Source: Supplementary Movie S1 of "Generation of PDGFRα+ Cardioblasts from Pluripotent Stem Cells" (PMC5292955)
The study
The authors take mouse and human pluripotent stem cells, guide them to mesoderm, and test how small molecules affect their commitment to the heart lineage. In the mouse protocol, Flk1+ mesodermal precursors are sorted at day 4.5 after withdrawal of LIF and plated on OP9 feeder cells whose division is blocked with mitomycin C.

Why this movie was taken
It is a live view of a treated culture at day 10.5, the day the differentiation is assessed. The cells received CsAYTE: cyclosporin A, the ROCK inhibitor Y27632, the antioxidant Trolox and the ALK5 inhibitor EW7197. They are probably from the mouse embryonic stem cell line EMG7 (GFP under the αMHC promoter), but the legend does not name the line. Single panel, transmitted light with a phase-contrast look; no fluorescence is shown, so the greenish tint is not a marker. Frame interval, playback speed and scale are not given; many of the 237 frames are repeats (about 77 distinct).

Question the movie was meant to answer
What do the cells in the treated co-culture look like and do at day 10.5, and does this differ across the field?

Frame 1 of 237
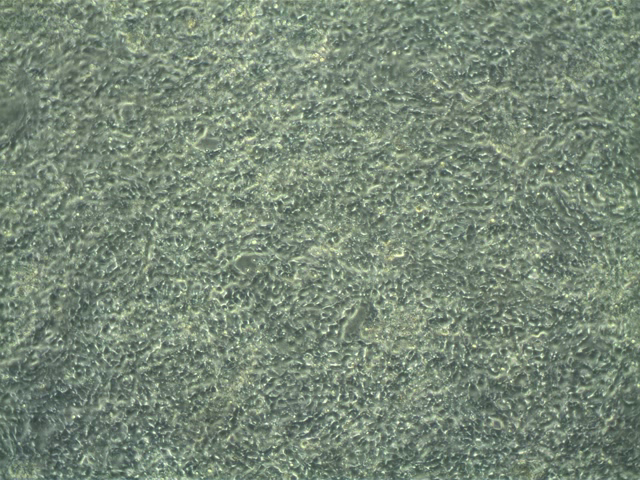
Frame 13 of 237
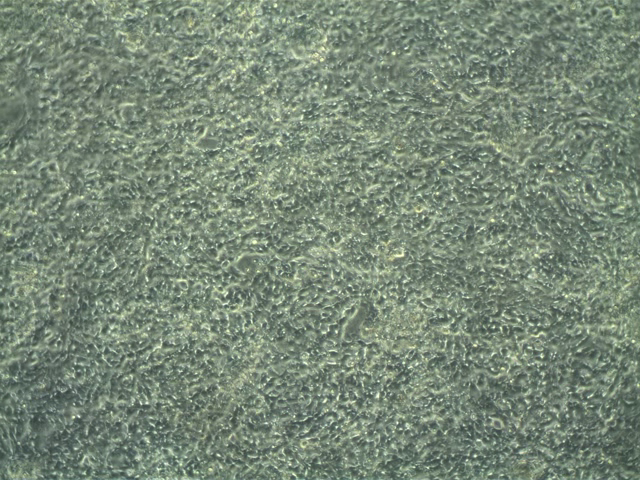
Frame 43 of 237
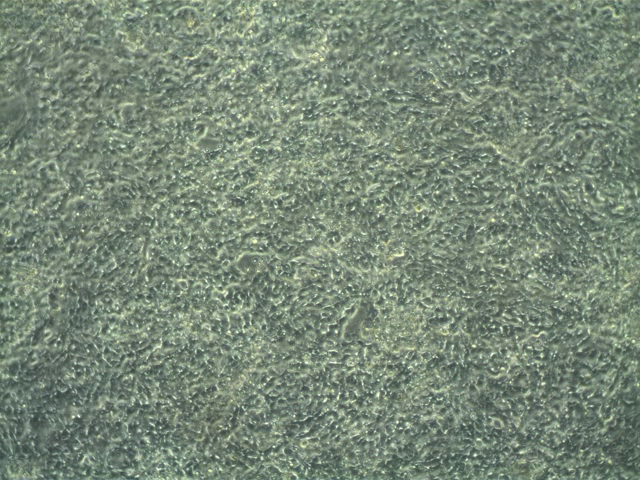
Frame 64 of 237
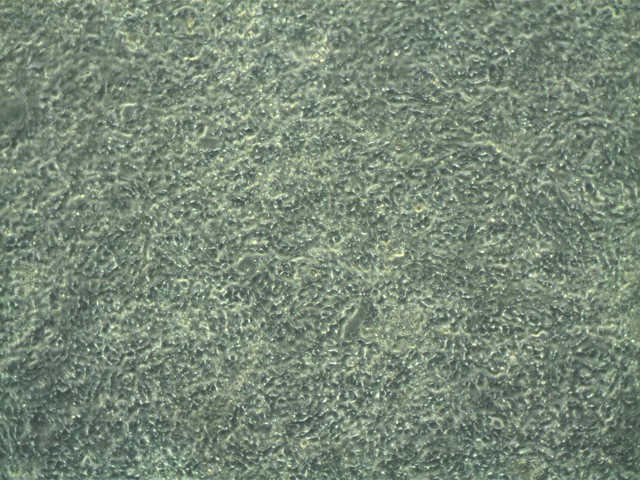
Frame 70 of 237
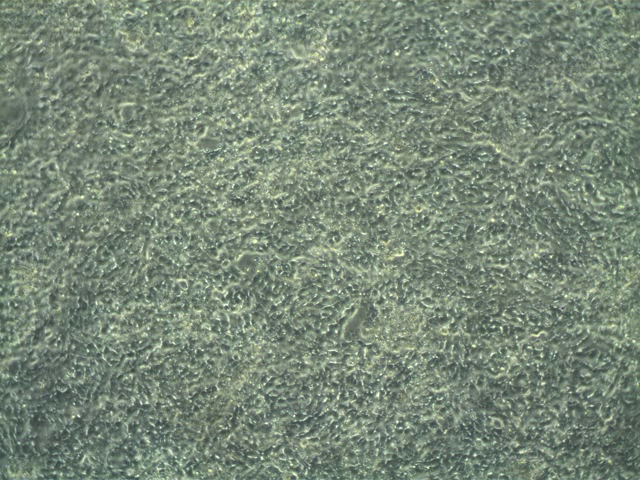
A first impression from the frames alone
Contraction bands are so closely spaced that more than one is on the sheet at once. Seen: narrow shortening bands run up the sheet in a repeated order (cells below the oval patch, oval patch, packed cells, small patch, upper edge). They lie about two fifths of the field height apart and do not clearly fade. The background does not predict a travelling wave. Known: in a fast, well-coupled sheet a microscope field normally shortens almost together. Inference: such a short mechanical wavelength needs slow conduction, fast activation or both. Possible causes are few gap junctions, immature sodium current, interspersed non-muscle cells, or a rotor outside the field driving a regular train of waves. The movie has no scale or frame interval, so speed and rate cannot be separated, and without an untreated culture the effect cannot be tied to CsAYTE.

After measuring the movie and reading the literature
Thin contraction bands sweep the beating sheet
In one film of a beating sheet of heart-muscle cells grown from stem cells, the beat crosses the microscope field as thin bands, usually two or more at once, and in the clearest parts of the film they seem to come from an arm of contraction circling a spot inside the field.

Untested first. There is no voltage or calcium signal, time stamp, scale or control beating movie, so cause, speed and any link to CsAYTE are open. The rotation test was not run at control positions. All counts come from one movie and one field.

The first reader's observation holds. Most of the 237 frames are copies, so I measured displacement and strain on 76 distinct images. The sheet does not shorten together: thin, curved strips of shortening are separated by still tissue. In 68 of 76 images at least half of the sampled columns carry two or more bands, with a median spacing of 208 px, 0.43 of the field height; 8 images fall short. Both strips are in the same image, so uneven sampling cannot have made them. Their curves and vertical segments do not fit a rolling shutter. Between consecutive images the best match is upward in 63 of 72 pairs; the other 9 are large downward steps, as aliasing would give.

The reader placed a possible rotor outside the field. I find a candidate inside it, near pixel (220,355), left of the central oval patch, where the contraction arm has a free end. Independent fits give one full phase turn around it in 2 of 4 windows (slots 18-35 and 56-78). Of the others, one gives the opposite sense at the same place, probably aliasing, and the first gives none. Without a template, shortening near the pivot steps anticlockwise in 55 of 68 pairs. It is locked to the upper bands in all four windows, but any coherent wave train would do that. Further singularities, mostly in weak signal, and low-motion patches beside the pivot also weaken the case. I put rotation in the field at 68% and a source there at 55%; waves from outside breaking at the patches remain possible.

Electrical re-entry and slow conduction are inferences. The wavelength is perhaps 14-26 cells, from a rough texture estimate. Nodal-type action potentials and about 56% marker-positive cells are clues, not tests.

The passages and figures I saw use the movie only for area of beating; an earlier day is described as beating 'synchronously'. Figs 3, 4, 6, S1 and S3-S9 were not viewed. Movie S2 has 10-minute steps and cannot test this. The nearest work I opened is drug-induced spiral motion in human stem-cell sheets, then spontaneous microscopic re-entry in HL1-6 cells. What is left is a new case of a known kind, and a caution that 'beating' may not mean synchronous beating.

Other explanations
1. Uneven sampling or aliasing makes the bands (2%): single images already hold separate strips. Aliasing can flip direction; the empty range in the shift histogram and upward-convex fronts argue against it.
2. Rolling camera shutter (2%): would give straight bands along rows and need a readout longer than a beat; bands curve, run vertically on the left and obliquely on the right. Shutter type was not checked.
3. Passive strain from one contracting patch (3%): strips of negative divergence travel with stretch beside them. Passive drag does broaden displacement bands, so band width is not contraction width.
4. Rotor or pacemaker outside the field, with waves bending or breaking at the low-motion patches (about 30%): fits slots 0-16 and the other singularities; fits less well the one-turn winding in slots 18-35 and 56-78. This is the first reader's version and is not excluded.
5. Focal pacemaker at the pivot (5%): would give closed rings; shortening sits in one sector (resultant 0.91), though any short strip near the pivot would raise that number and no control position was run.
6. CsAYTE caused the slow conduction: cannot be tested.

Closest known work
Nearest: PMC5715012 (opened in part): hiPSC cardiac sheets mixed with non-myocytes, spiral re-entry seen by label-free motion imaging. Same: contraction-based spiral, mixed cells. Differs: human, 3D, induced with an IKr blocker, with normal unidirectional beats before drug.
PMC6004038 (opened in part): HL1-6 atrial line spontaneously shows microscopic re-entry with slow conduction (about 41 mm/s). Differs: cell line, calcium dye.
PMC4452796 (opened in part): spontaneous re-entry in neonatal rat monolayers; beating above 3 Hz in phase contrast assumed to be re-entry.
PMC4585316 (opened in part): mouse stem-cell cardiomyocyte strands conduct at 5.5 against 34.9 cm/s in primary cells; no spirals.
PMC5509676, PMC7070090 (abstract only): rotors in hESC atrial sheets, circulating waves in hiPSC rings. PMC3043062 (abstract opening only): earlier cyclosporin A work.
Left as new: the same kind of wave, apparently without a pro-arrhythmic drug, in Flk1+ mouse stem-cell cardiomyocytes on OP9, with a wavelength under half a microscope field; one culture.

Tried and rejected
A single global frequency (0.225 cycles/slot) failed: harmonic fits explain 10-19% of displacement variance against 3-10% shuffled, because images are unevenly spaced and the pattern changes; phase per image was fitted instead (R2 0.59-0.69, with free phase per image so partly self-fitting). The best-fit starting frequency was barely preferred over others, so beat rate per slot is not firm. The slots 56-78 template explains 0.14 of variance elsewhere, negative in a run of images around slots 27-34, though mirrored (-0.26) and flipped (-0.21) templates do worse. Frames 139-140 seemed a close pair giving direction, but are the same exposure. Texture gave no firm cell size. Singularities at left edge and upper right recur but lie mostly in weak signal and are not claimed. An earlier wording that the spiral 'drives' the beating was withdrawn.

